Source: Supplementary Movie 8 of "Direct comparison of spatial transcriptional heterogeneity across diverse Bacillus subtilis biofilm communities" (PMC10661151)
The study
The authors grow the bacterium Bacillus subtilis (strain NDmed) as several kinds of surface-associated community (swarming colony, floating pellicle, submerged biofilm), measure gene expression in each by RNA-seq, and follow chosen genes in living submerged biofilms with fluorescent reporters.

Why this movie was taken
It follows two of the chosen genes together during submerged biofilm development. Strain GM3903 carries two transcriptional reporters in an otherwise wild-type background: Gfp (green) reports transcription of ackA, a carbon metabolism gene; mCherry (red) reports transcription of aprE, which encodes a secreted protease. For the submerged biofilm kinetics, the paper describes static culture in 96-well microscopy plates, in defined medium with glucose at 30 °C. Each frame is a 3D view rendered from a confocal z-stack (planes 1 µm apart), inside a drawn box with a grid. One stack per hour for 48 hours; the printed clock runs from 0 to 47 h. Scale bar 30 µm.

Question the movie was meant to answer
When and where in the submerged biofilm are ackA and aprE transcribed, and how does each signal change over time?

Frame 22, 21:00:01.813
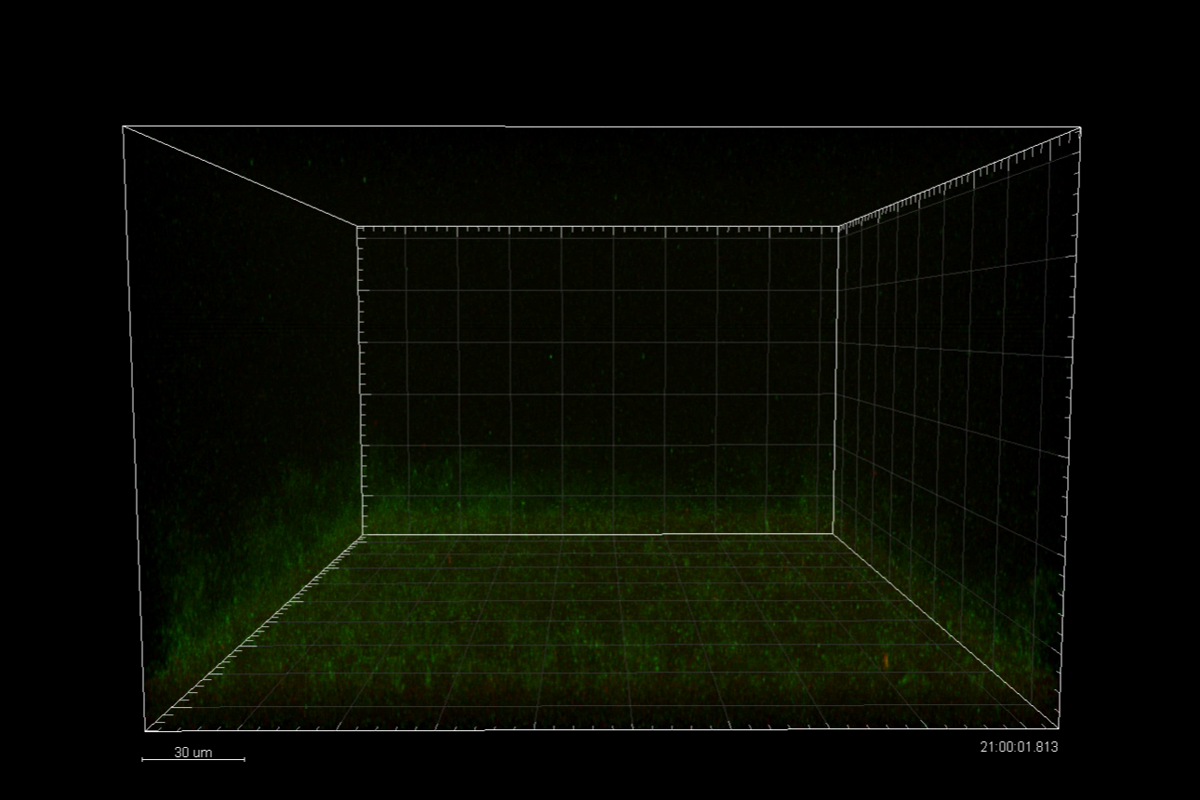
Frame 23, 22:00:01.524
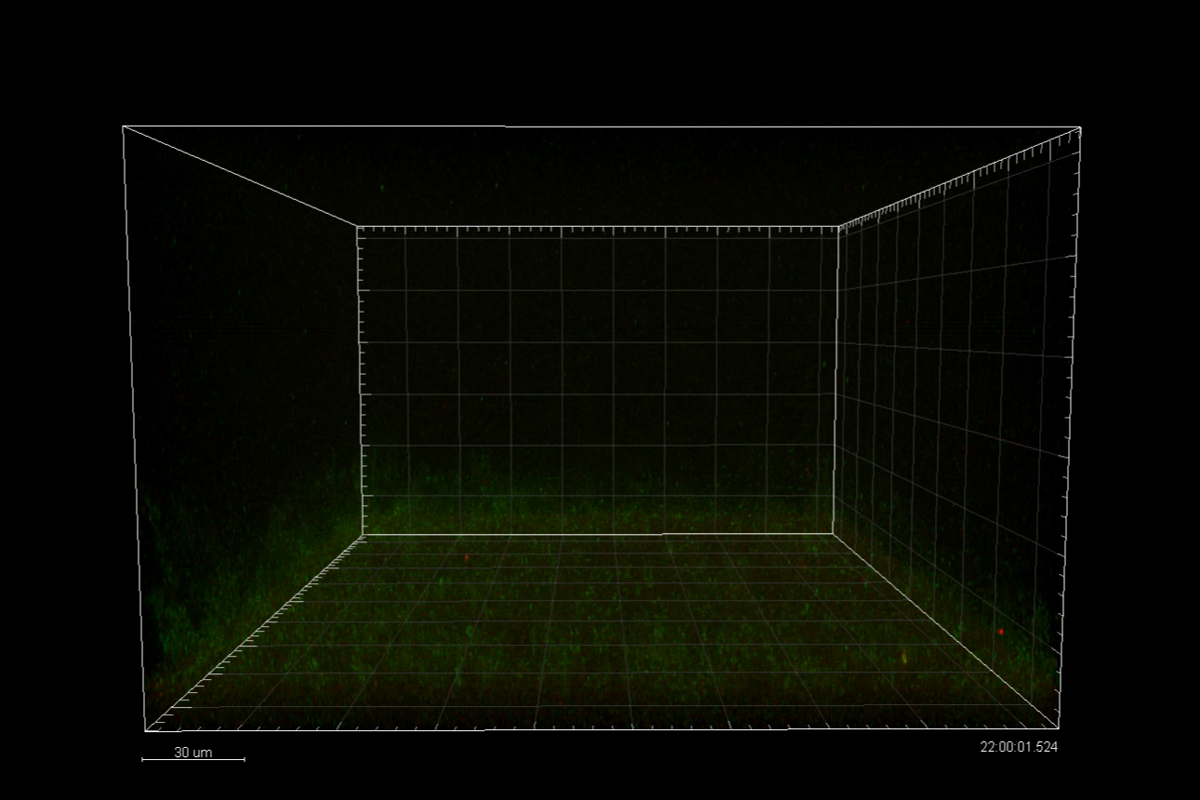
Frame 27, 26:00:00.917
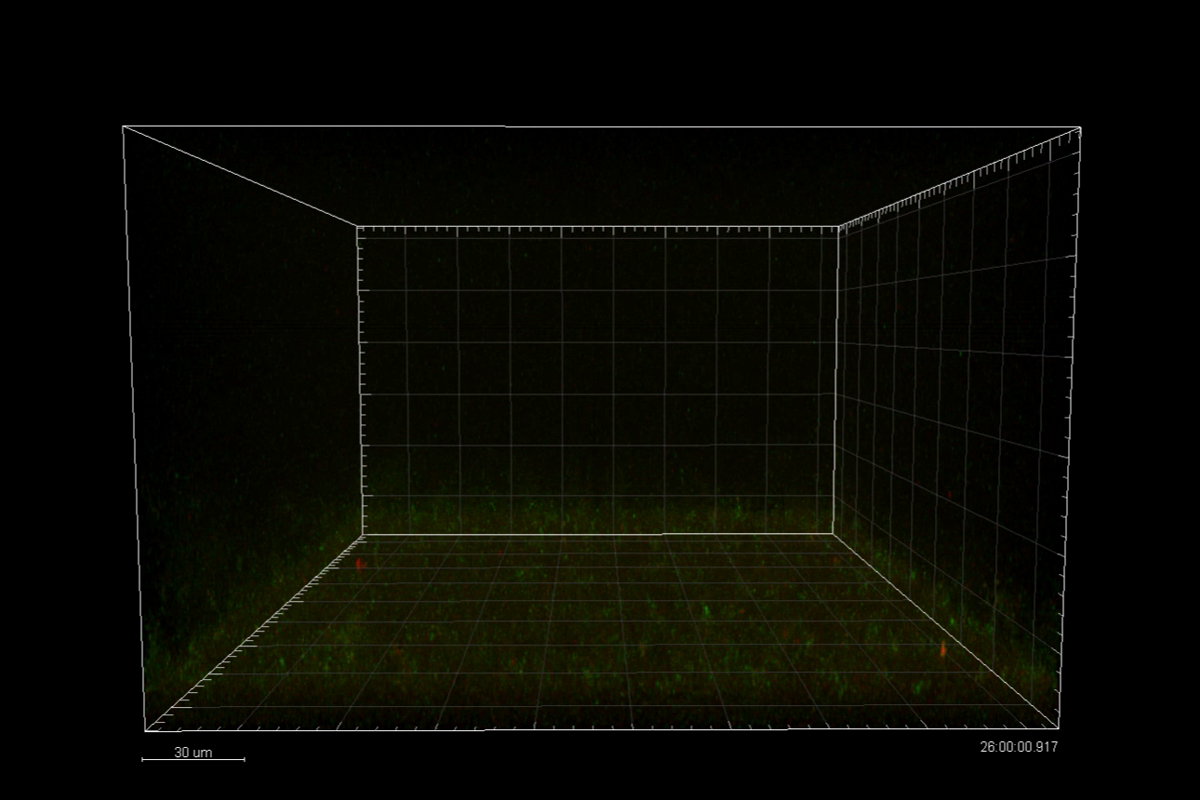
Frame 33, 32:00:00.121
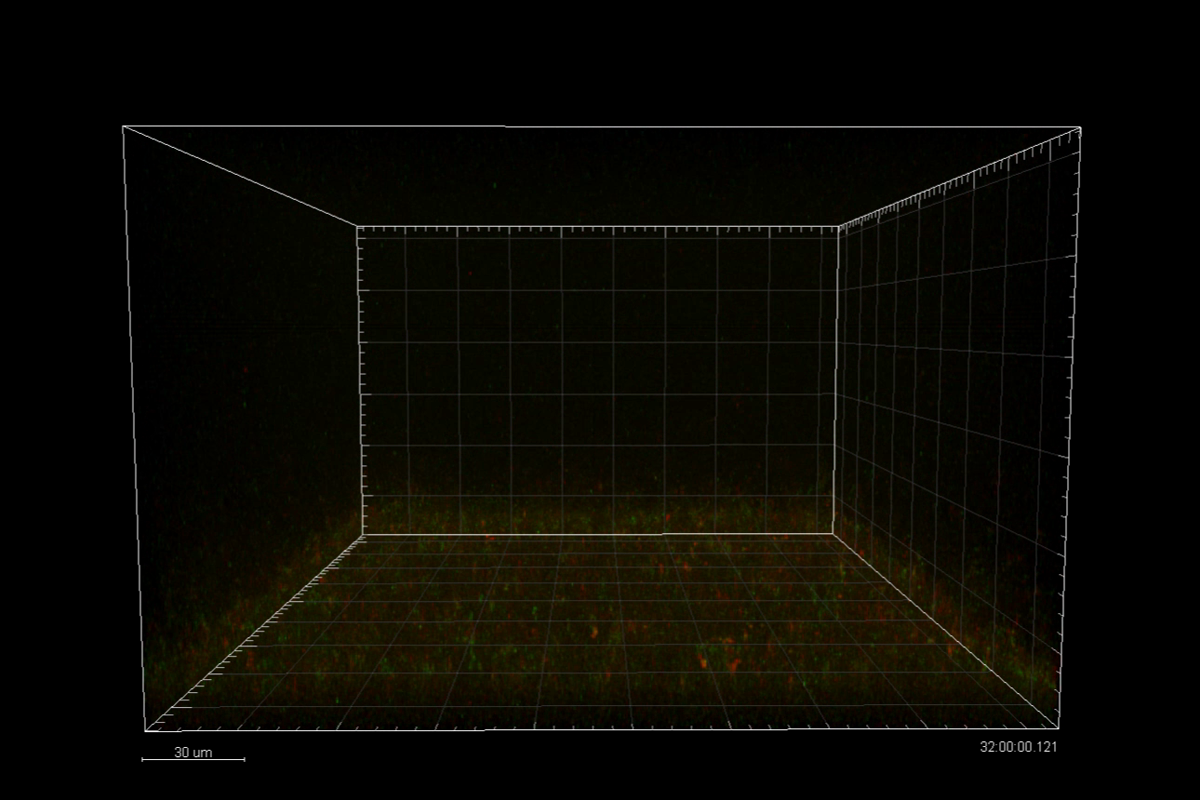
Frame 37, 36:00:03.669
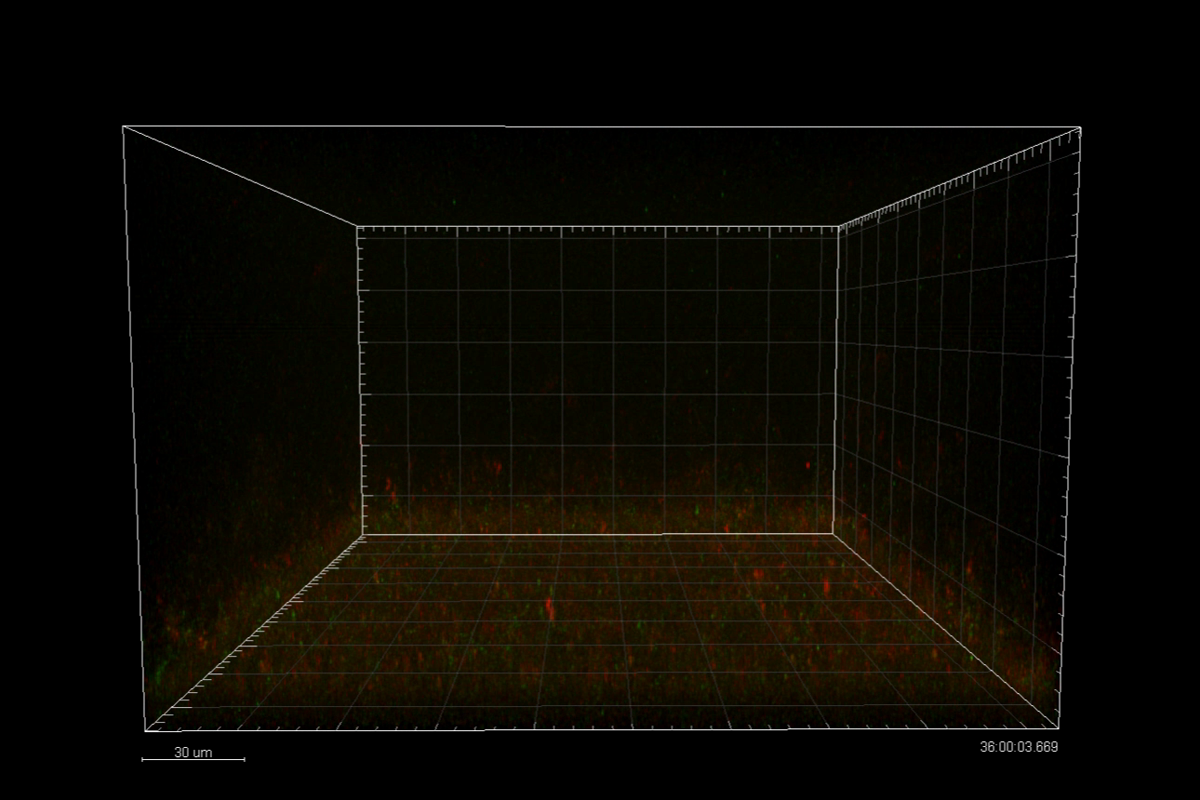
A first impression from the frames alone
Layer-wide Gfp falls from about 22 h to 36 h, then partly recovers: possible acidification and pH recovery as well as ackA regulation. The notes record Gfp fading from its 21 h high to a low near 36 h, then a small, diffuse gain to 47 h, while layer mCherry rises through the fading phase. Dilution by growth or loss of cells should lower both proteins, so a fall in Gfp alone needs another factor: lower ackA transcription plus some turnover, or weaker fluorescence of existing Gfp. Overflow metabolism excretes acetate, and many Gfp variants dim in acid whereas mCherry is much less sensitive. Acetate build-up followed by its reuse, or by ammonia release from amino acids, could therefore produce both the fall and the recovery. This is inference: pH was not measured, and late autofluorescence could also explain the recovery.

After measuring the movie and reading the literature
Metabolic gene signal falls, then partly returns
In one movie of a bacterial biofilm, the green signal reporting an acetate-making gene falls by about 40-45% up to 36 hours and then regains about half or more of the loss; the paper's own plots already show this, its cause is untested, and other green reporters do not share the fall as dimming by acid would predict.

The tests that would decide the cause, medium pH, acetate, an unlabelled well and ackA mRNA over time, do not exist in the files and could not be run. What follows separates what is seen from what is guessed.

Seen, in one movie: Gfp reporting ackA sits on a plateau at about 17-20 h, falls 40-45% to a minimum at 36 h and regains 46-66% of the loss by 47 h. All 48 floor tiles measured fall and rise, but the front floor hardly recovers, so 'whole basal layer' is too wide. The 22 h peak is one outlier frame. Loss is steeper high in the layer, so thinning contributes. The region above the layer is flat, against a gain step. Mean red is flat during the green return, against bleed-through, although late red and green changes correlate across tiles (r = 0.54).

Acid dimming predicts that other Gfp reporters fall together. Of two controls bright enough to test, neither falls: constitutive Gfp rises, and hag-Gfp rises and then drops while ackA recovers. These controls are imperfect (ongoing synthesis, saturation, z-wide steps in the hag kymograph). Two results go the other way: ctaA-Gfp dips and returns in three of three replicates, and green rises late in three of four other movies. Published biofilm pH turns upward at 15 h and keeps rising for 31 h, the wrong phase for this fall, in a different medium. Oxygen is near zero from about 5 h to 24 h, where the trace ends. So acidification is not supported, but not excluded as a contributor.

The plainer account of the fall is the authors' own: ackA declines as glucose runs out, as AckA does in pellicles, with older Gfp lost through death, shedding and dilution. The return could be renewed carbon metabolism on dead-cell material, since the paper reports glycolysis returning after 24 h. That is inference. Late autofluorescence is nearly as likely for the return; the dim epsA-Gfp kymographs suggest it is smaller than the ackA gain, by eye only.

The paper's text states only gradual downregulation, but Fig. 3b plots both the fall and the return, and Supp. Fig. 13 shows the fall in three of three replicates and the late rise in two of three. The observation is therefore real and already in print as a plot. All that is left unstated is a small late return, not fully reproducible and of untested cause.

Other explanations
1. pH dimming then recovery of Gfp: about 7% as main cause of the fall, 7% of the rise. For: biofilm pH falls to about 5.5 and returns to about 6.9 (PMC10936434); cytoplasmic pH falls from about 8 to 7 after growth (PMC3685010); ctaA-Gfp dips at a similar time in 3 of 3 replicates. Against: constitutive and hag Gfp do not fall with ackA; in PMC10936434 acidification ended at 15 h and pH rose for the next 31 h, opposite to a 22-36 h fall, though in another medium and biofilm type; medium has 50 mM Tris. pH untested.
2. Layer thinning, cell loss: about 20% for the fall. For: larger loss high in the layer; dead-cell wave at about 15-24 h. Against: constitutive Gfp rises in the floor region.
3. Oxygen-limited Gfp maturation: about 8% for the fall, 5% for the rise. For: oxygen near zero by about 5 h; GFP and mCherry both mislead in low oxygen (PMC6037777). Against: trace is flat near zero to 24 h where it ends, and mCherry and other Gfp rise. Oxygen after 24 h untested.
4. Late autofluorescence: about 35% for the rise; cannot make the fall. For: diffuse gain; green rises late in 3 of 4 other movies. Against: epsA-gfpmut3 basal rise read by eye as 0.2-0.3 a.u. or less against about 0.4-0.5 for ackA in replicates 1-2. No unlabelled strain seen.
5. Red bleed-through: about 5% for the rise. For: tile r = 0.54. Against: mean red flat while green rises.
6. Focus, laser or gain drift: about 5% for each. Against: region above the layer flat, authors report laser within 10%. Focus at the base was not tested separately.

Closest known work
Nearest: PMC10661151 (source, opened), which plots the same fall and return; only the fall is stated in its text. Left as new: naming the late return, which has 2 of 3 replicates.
PMC6529636 (opened): B. subtilis pellicle; AckA transcript and protein decrease during development, with a switch from acetate to acetoin. Same direction as the fall; pellicle, omics, no late return in the passages read.
PMC10936434 (opened): two-phase biofilm pH linked to acetate and acetoin. Same chemistry as the proposed cause; minimally buffered medium, NCIB 3610, timing does not match.
PMC6025961 (opened): acetate released then reabsorbed as acetoin is made; planktonic.
PMC6037777 (opened): GFP and mCherry mislead in oxygen-poor E. coli biofilms.
PMC3685010 (opened): B. subtilis cytoplasmic pH falls at the end of growth.

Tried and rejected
Global gain or display step: region above the layer flat. Repeated or spliced frames: none. Red bleed-through as the main late gain: mean red flat, small slopes, though tile r = 0.54 remains. A dip general to Gfp: 0 of 2 bright controls fall; comGA and gapB were too dim at 22-36 h to count as tests. hag alone as a decisive control: not accepted, z-wide steps in its kymograph. Peak exactly at 22 h: rejected, one outlier frame. 'Whole basal layer' recovery: narrowed, front floor hardly recovers.

